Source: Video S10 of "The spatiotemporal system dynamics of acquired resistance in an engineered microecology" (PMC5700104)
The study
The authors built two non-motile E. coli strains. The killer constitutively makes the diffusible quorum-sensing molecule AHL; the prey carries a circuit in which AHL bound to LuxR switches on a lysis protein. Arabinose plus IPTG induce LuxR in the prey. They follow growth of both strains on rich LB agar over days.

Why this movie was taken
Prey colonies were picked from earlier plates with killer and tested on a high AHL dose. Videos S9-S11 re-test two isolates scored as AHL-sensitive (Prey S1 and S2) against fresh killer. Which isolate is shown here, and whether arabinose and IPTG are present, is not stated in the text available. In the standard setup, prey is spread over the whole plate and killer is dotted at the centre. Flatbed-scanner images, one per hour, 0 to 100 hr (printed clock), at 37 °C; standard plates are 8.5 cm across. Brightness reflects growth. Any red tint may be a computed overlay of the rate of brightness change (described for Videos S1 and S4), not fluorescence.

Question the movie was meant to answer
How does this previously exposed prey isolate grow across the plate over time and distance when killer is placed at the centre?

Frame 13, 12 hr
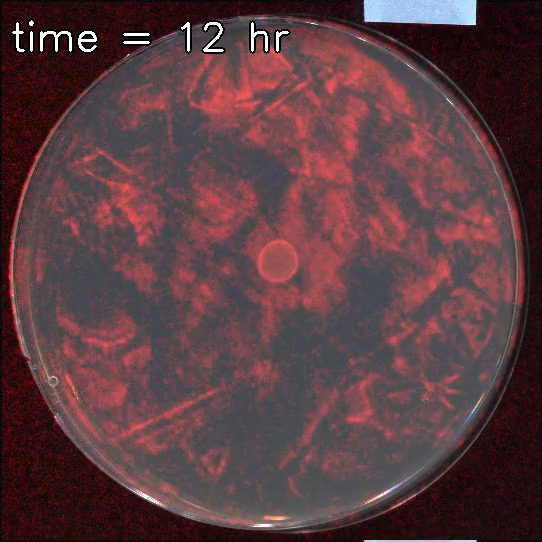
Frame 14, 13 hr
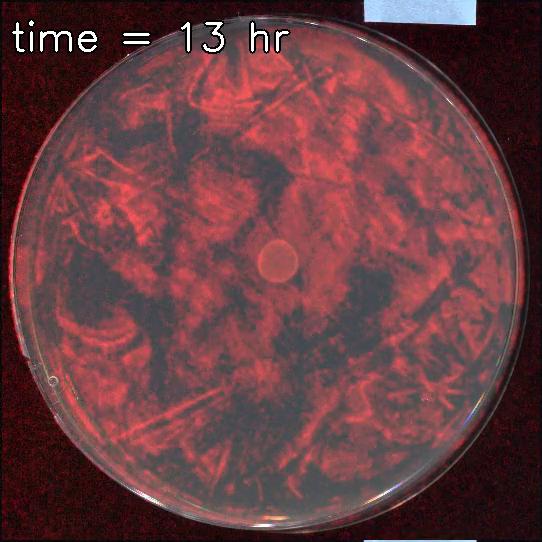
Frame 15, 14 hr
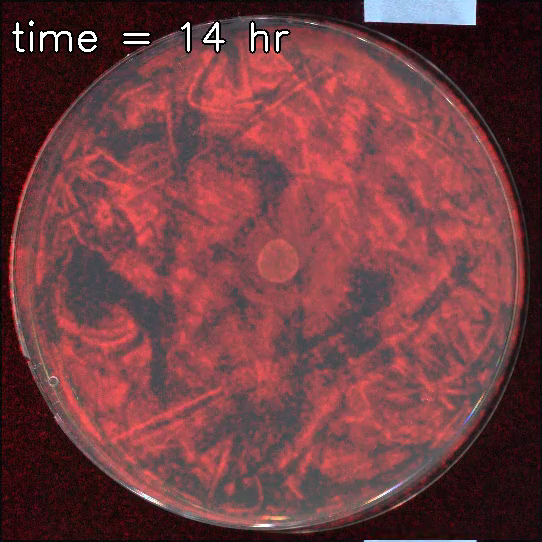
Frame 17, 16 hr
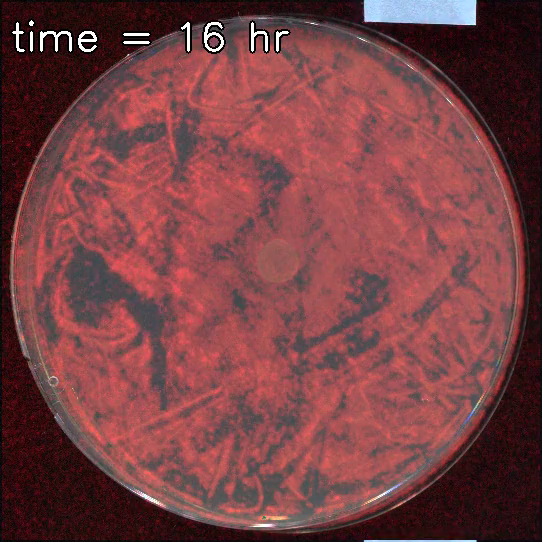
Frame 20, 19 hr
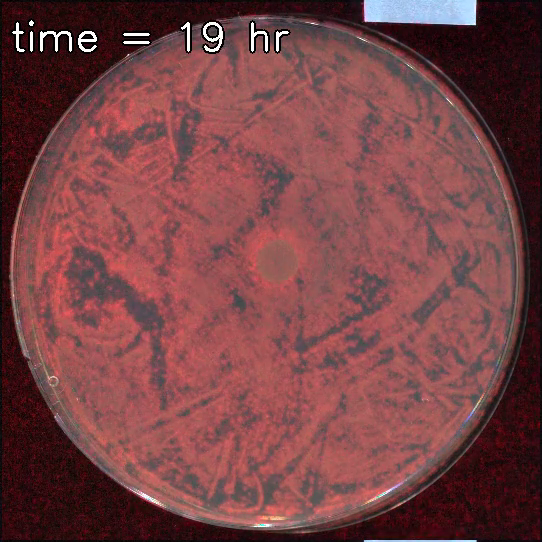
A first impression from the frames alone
Prey next to the killer is held back, then outgrows the rest as an outward-moving halo. Seen: prey bordering the spot gains less than equally dense prey farther out from about 12 to 16 hr. From about 17 hr a ring of extra growth appears at the killer's edge, moves out to 4-5 mm by 21-22 hr and fades by 25 hr. The notes find that underlying brightness rises in the ring, and the spot does not widen. Inference: something diffusible first restrained these cells, then allowed or fed later growth. Candidates are unspent nutrients, nutrients from lysed neighbours, a killer by-product, or prey adapting to AHL. The background predicts suppression near the killer, not suppression followed by overshoot.

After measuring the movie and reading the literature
Killer spot launches an outward wave of brightening
On all four opened plates with a central "killer" spot and no inducers, a ring of extra brightening (probably renewed growth) appears in the prey lawn around the spot; on the two with lysis-resistant prey it crosses most of the dish at about 1.4 mm per hour, although the paper lists those two as having no wave.

Untested first: no plate here measures pH, metabolites or cell number, uses a killer lacking AHL, or grows the resistant prey without killer. Cause is therefore open.

The ring is real. The red tint is a delayed, unsigned rate overlay, so I measured green, which it leaves alone. In S10 the excess growth rate peaks 4 mm from the spot centre at 16 hr and 6-6.5 mm at 21-22 hr, and is gone by 24 hr. Density-matched, it is about 4-7 standard deviations above random centres and present in 8 of 8 sectors. The restraint before it is softer: about a third less gain at 5-6 mm, but a prey-alone plate shows roughly half of that at its bare centre. "Outgrows" is mostly a head start.

Sister movies change the meaning. Prey R1 and R2 carry a transposon in the lysis gene. On both plates (S6, S7) a halo starts at the killer edge at the same time and becomes a ring reaching about 30 mm. Ahead of it the lawn has nearly stalled; as it passes, green brightness rises by nearly half. Arrival is later with distance in 12 of 12 sectors on each plate, at about 1.4 mm/hr, without the slowing that diffusion predicts; local density and earlier growth add almost nothing to distance as predictors. Prey alone has no central halo, S9 a weak displaced one, and S11, with inducers, a kill zone.

So lysis of neighbours or adaptation to AHL killing explains little: the wave is clearest where lysis is disabled and restraint least. My reading is that the dense spot starts a second growth phase which lawn cells may relay. In S10 the lawn does not stall, so only a stub shows; that link is inferred, and S10 itself has no plate-wide front. Relief from acid or acetate arrest is a candidate (compare). The second step is yellower with little blue gain, so growth is inferred from brightness.

The paper plots a wild-type dip around the killer and a later "ring of death", and shows that waves can also arise without killer from about 70 hr. Table S1 lists no wave for S6, S7 and S10 and the text says R1 and R2 were unaffected; the videos show otherwise on 2 of 2 plates. Nine searches found the chemistry but no such front.

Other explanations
1. AHL restraint, then adaptation or lysate feeding via the lysis circuit (about 7%). For: early deficit near the spot. Against: strongest halo in lysis-disrupted R1/R2 with least restraint; S9, most restrained (-1.8, z about -4.5), has the weakest.
2. Killer product or spare nutrient diffusing to a threshold, no relay (about 25% for S6/S7; S10 alone cannot exclude it). For: killer-centred. Against: exponent 1.07-1.44, r^2 slopes 50-56 mm^2/hr, several times 4D for a small molecule (my estimate).
3. Lawn maturing by itself on a density gradient (phase wave; about 8% for S6/S7). For: first phase is about 1 hr earlier near the centre. Against: arrival differs by over 10 hr; adding density and first-phase timing to distance lifts R2 only from 0.94 to 0.94 and 0.91 to 0.93. A radial gradient in agar depth or moisture is not excluded.
4. Optical or colour change without biomass (about 15% as sole cause). For: little blue gain. Against: stall then large green step, brief blue rise in S6/S7.
5. AHL acting through LuxR or native SdiA on metabolism: about 10%, untestable here; every killer makes AHL.
6. Antibiotic removal around the spot (about 8%). For: resistance genes in the killer. Against: prey carries them too.
7. Overlay, inoculum or drift artefact (<3%). Against: raw green, density-matched, all sectors; black corner steady apart from a small blip at 28 hr.
8. Killer spot spreading (<3%): ring reaches 10-30 mm, spot stays near 3.5 mm in S10.

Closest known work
Nearest opened: PMC5700104 (source). Same plates and a killer-centred wave; it reports prey death after about 30 hr in wild type, and no wave in S6, S7, S10. Left as new: an earlier brightening wave on 2 of 2 resistant-prey plates and its likely stub in S10.
PMC5868856 (opened): bacterial pH change feeds back on growth. Same feedback idea; liquid, other species, no lawn front in passages read.
PMC7693008 (opened): E. coli acidifies then re-alkalinises liquid medium; low pH on glucose arrests growth. Same candidate chemistry; no space.
PMC8579308 (opened): alanine cross-feeding in E. coli colonies; tens of microns, not centimetres.
PMC4376365, PMC5562313 (not opened; abstracts): acetate cross-feeding inside colonies.
PMC5482491 (not opened; abstract): reaction-diffusion model of quorum-sensing switching; not growth.
Nine searches of open PMC titles and abstracts found no spot-triggered second-growth front in an E. coli lawn; work outside that set may exist.

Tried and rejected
Red-overlay artefact: rejected with raw green. Uneven inoculum: rejected for the halo, only partly for the restraint. Phase wave from lawn density: tested, little support.
Against my reading: S10 has no clear radial order in 90% or 95% times beyond 6 mm, so the plate-wide front is not shown in S10. S9's halo is weak (+1.0, z 3.9 at 6.5-8 mm) and negative nearer the spot. Blue barely rises in the second step. S7 does not clearly accelerate.
Weak fits: the automatic S9 front fit picked unrelated peaks, not used. Two S7 quadrants gave negative outer speeds from noise. The 12-sector rerun used a search window of about -7 to +8 hr around a 1.4 mm/hr path, so it favours that speed; checks did not use it and agree for S6, S7 overall and the two clean S7 quadrants.
S5 is a weak control: wild-type prey, different labels, perhaps another batch. S4, S8 and S12-S16 not opened (5-movie limit).

